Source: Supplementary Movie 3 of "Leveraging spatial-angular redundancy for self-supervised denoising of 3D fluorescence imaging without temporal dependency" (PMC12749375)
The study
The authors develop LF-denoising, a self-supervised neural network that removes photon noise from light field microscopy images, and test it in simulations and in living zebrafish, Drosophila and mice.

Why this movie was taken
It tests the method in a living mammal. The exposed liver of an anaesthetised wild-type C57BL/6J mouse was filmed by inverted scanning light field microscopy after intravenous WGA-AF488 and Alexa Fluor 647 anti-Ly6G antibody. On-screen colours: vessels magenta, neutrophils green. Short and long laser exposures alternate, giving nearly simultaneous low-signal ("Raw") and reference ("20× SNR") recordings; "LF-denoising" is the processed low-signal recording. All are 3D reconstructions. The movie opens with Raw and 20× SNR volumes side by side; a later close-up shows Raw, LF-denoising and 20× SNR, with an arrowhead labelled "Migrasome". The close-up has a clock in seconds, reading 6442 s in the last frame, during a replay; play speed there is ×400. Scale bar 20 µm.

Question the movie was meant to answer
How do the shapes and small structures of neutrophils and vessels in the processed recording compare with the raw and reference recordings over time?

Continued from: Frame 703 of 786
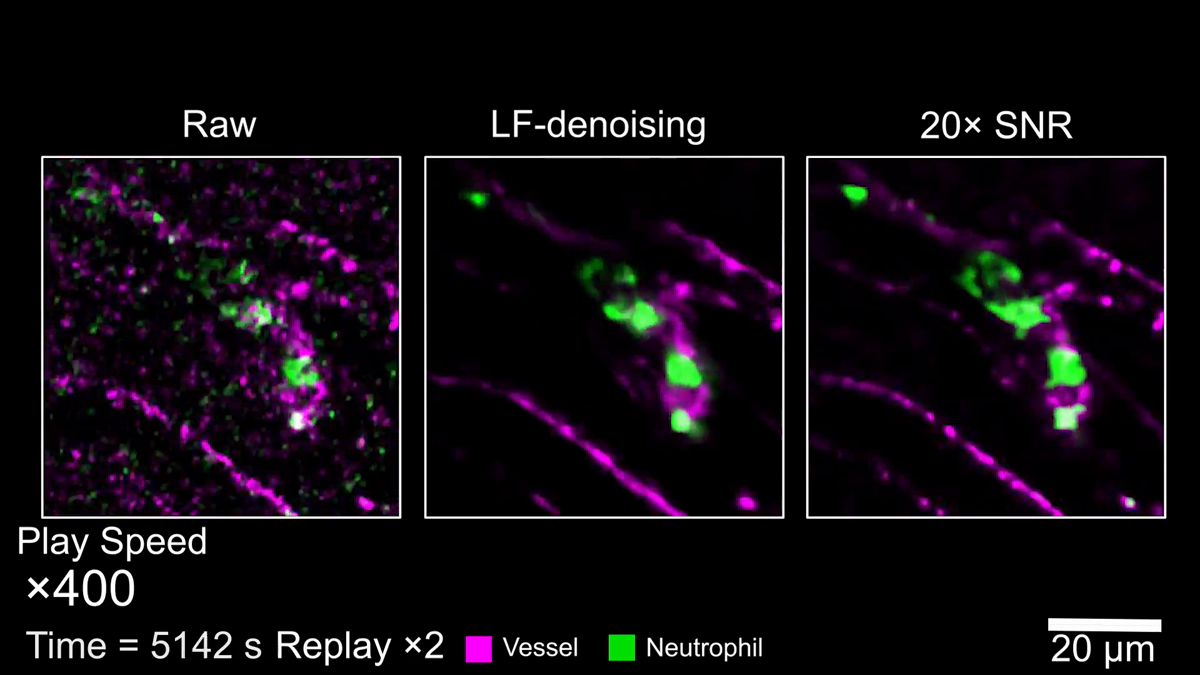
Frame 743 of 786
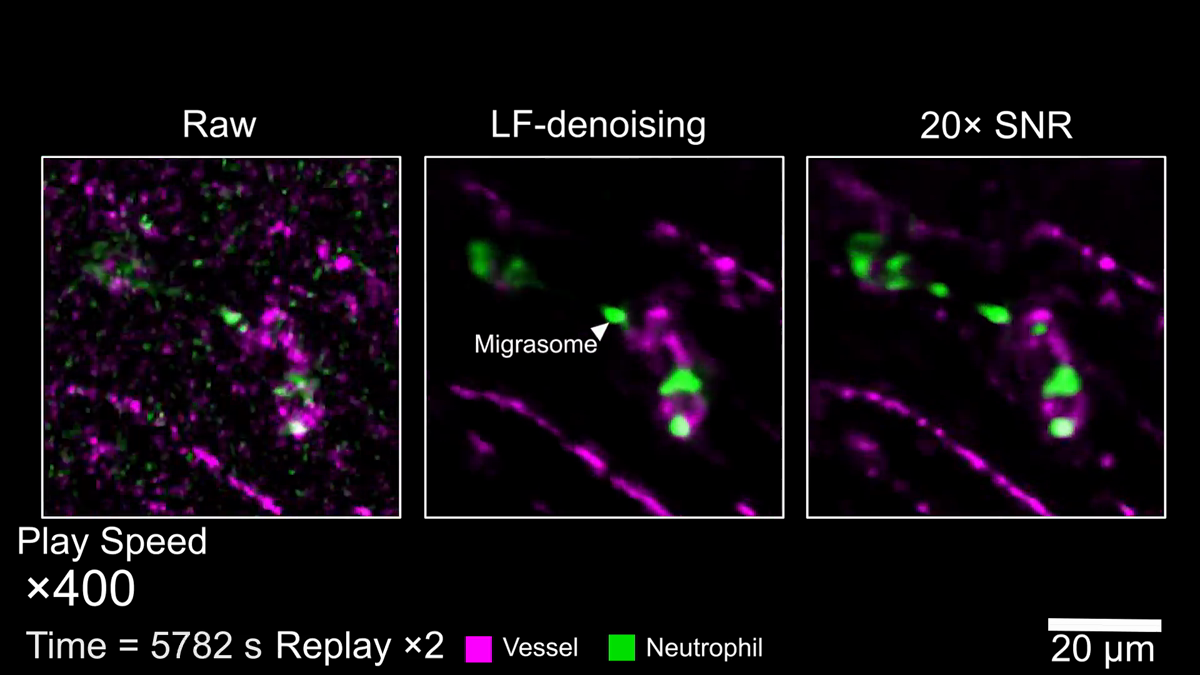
The second replay shows the same neutrophil departing again, so it refines the sequence without being an independent repeat. At 5142 s a broad, jagged Ly6G-positive mass joins the hollow front. By 5222 s it has narrowed to a compact piece still touching the cell's tapered rear; at 5262 s only a faint link remains, and by 5302 s a gap has opened. This order fits actomyosin contraction pulling the body forward until an adherent tail necks off.

A Ly6G spot about 2 µm across now stands apart where the mass's clump-side flank had been, and it stays beside the clump to 5782 s, partly overlapping WGA. It may be a second residue of the same tail, perhaps closer to typical migrasome size than the arrowed one.

The arrowed remnant changes late: bent at 5462–5542 s, it becomes a rod aimed at the departing cell by about 5620 s and keeps that shape to 5782 s, as a fibre under growing tension might cause. It carries little WGA, about as little as the cell itself and far less than the lumps in the clump. In cultured cells WGA labels migrasomes more strongly than the fibres they grow on (PMC6389894), so this label does not mark the remnant as a migrasome. Denoising keeps this rod at 5782 s but loses both the clump-side spot and the bead behind the cell.

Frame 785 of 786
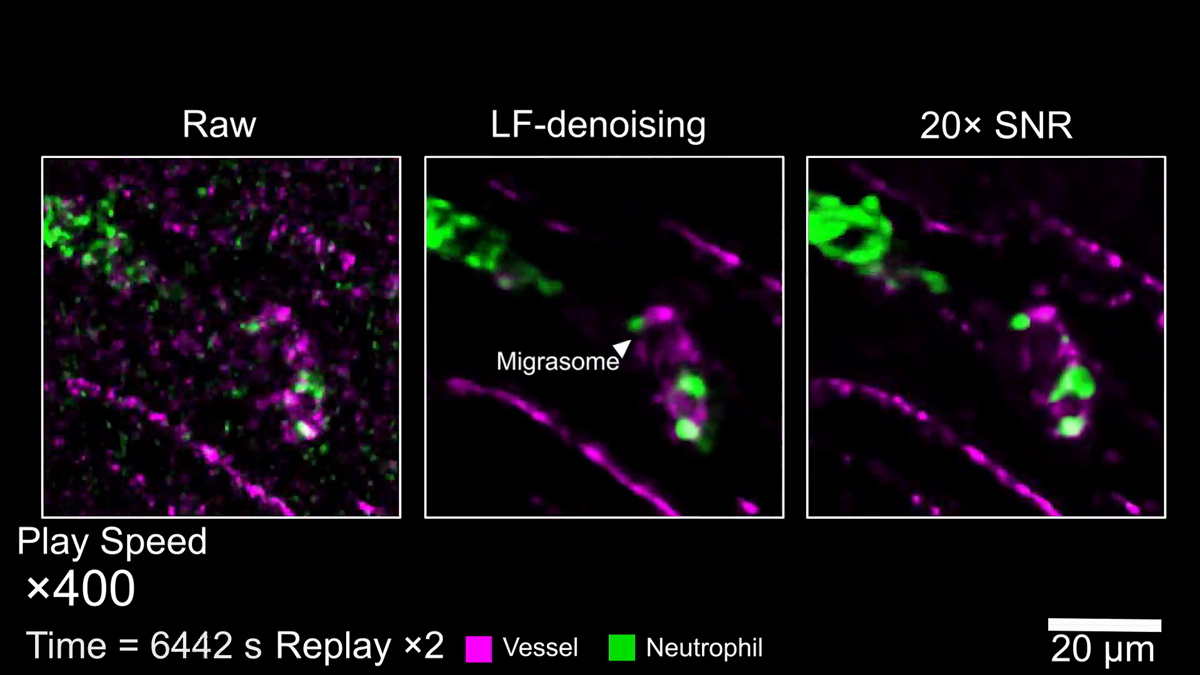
The remnant loses its rod shape before it springs back, and the recoil coincides with the neutrophil drawing in. By 5862 s the remnant has started to shorten and the bead behind the cell has all but faded; it is round by about 5962 s. It stays several micrometres out until about 6062 s. The neutrophil's extended front then withdraws and by 6102 s the cell is compact, roughly 7 µm nearer. The remnant moves with it in time, returning 3–4 µm toward the WGA-rich clump between 6062 and 6182 s. No other cell is seen entering at this time, so one neutrophil reversing, and so slackening an unresolved fibre, is the simplest reading. Breakage or flow remains possible, and the dim, shifted tissue around 5940–6020 s blurs the cell's course.

From about 6282 s a small Ly6G-positive edge appears at the volume's border while the neutrophil, hooked at 6322 s, is still inside. The border patch is large by 6382 s, and by 6442 s a bright, hollow mass fills that border. This strengthens the case for a second neutrophil arriving, perhaps merging in outline with the first.

The remnant persists to the end. Denoising keeps it, but fainter, and breaks the arriving rim into patches.

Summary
In this mouse liver, neutrophils crawl through sinusoids whose WGA-labelled walls form a largely stable scaffold. The opening volume only turns (to about frame 445), so it shows anatomy but no migration. At about 4902 s one neutrophil enters at the border and crawls about 15 µm in a minute. Another, anchored at a WGA-rich clump, unfolds and stretches along its vessel, its front advancing most between 4962 and 5062 s. It parts from two bright lumps in the clump by about 5100 s, draws back, and extends again by 5222 s. A jagged mass behind its hollow front narrows and is separated by about 5302 s, leaving a compact remnant, later arrowed "Migrasome". Actin-driven protrusion, rear adhesion and actomyosin contraction probably drive this. The cell crawls about 12 µm between 5262 and 5802 s, while the remnant shifts 3–4 µm after it and becomes a rod. The tissue itself dims and slides about 3 µm around 5800–6020 s, probably a depth shift, and returns. The remnant rounds up, then recoils 3–4 µm toward the clump between 6062 and 6182 s, as the neutrophil draws in and lies nearer. By 6442 s a larger Ly6G-positive mass, probably a second neutrophil, fills the border; the remnant persists. Both replays repeat this single event. Close-up lengths use its own bar, which reads about a quarter longer than the opening bar on the same vessels.

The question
Largely answered for large structures, less well for small ones. LF-denoising recovers sinusoid walls, cell positions, neutrophil elongation and usually the arrowed remnant from Raw recordings where these are weak or lost (frames 319, 509). Across 18 close-up time points, the Ly6G image correlates with the reference at 0.72–0.89 after denoising against 0.23–0.77 for lightly smoothed Raw; for WGA the ranges are 0.82–0.92 and 0.63–0.82. It follows the large movements at the reference's timing. Fine Ly6G structure is less faithful: rims become patches, spots merge, and the hollow front breaks up. It shows the bead behind the cell while the two touch, but by 5782 s loses both the bead and a clump-side spot (frame 509); at 6002–6022 s, when Raw is weakest, it almost loses the remnant itself. At 6442 s the remnant is fainter and the arriving rim patchier (frame 785). Frame 457 cannot test this because the views overlap. All of this comes from one animal and one event.

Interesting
1. The remnant trails the neutrophil, elongates, then returns toward the clump as the cell draws back. It could hang on an elastic retraction fibre that stretches and then slackens or breaks. Fairly sure of the movement: the outward shift comes mainly before the tissue drifts, and the return holds relative to the clump's lumps. The fibre is a guess, and flow could contribute. Test with super-resolution membrane imaging, a flow tracer and laser cutting of the suspected fibre.

2. The remnant looks like a necked-off tail, about 3–4 µm once blurred. Migrasomes are 0.5–3 µm, and neutrophils do make them in the circulation, where some stay attached to vessels (PMC9786993). It carries little WGA, although WGA labels migrasomes strongly in cultured cells (PMC6389894); limited lectin in the plasma could explain that. A smaller spot stays by the clump until it fades. Fairly sure the remnant came from this cell, unsure of its identity. Test for tetraspanins and integrins, and in neutrophils with reduced migrasome formation.

3. Ly6G-positive lumps persist within the WGA-rich clump after the column parts from them. They could be a retained rear, or membrane that Kupffer cells hold or engulf. Low confidence: the clump has no macrophage marker, and a second adherent neutrophil could look alike. Test with F4/80 or Clec4f labelling, a pH-sensitive neutrophil membrane reporter and Kupffer cell depletion.

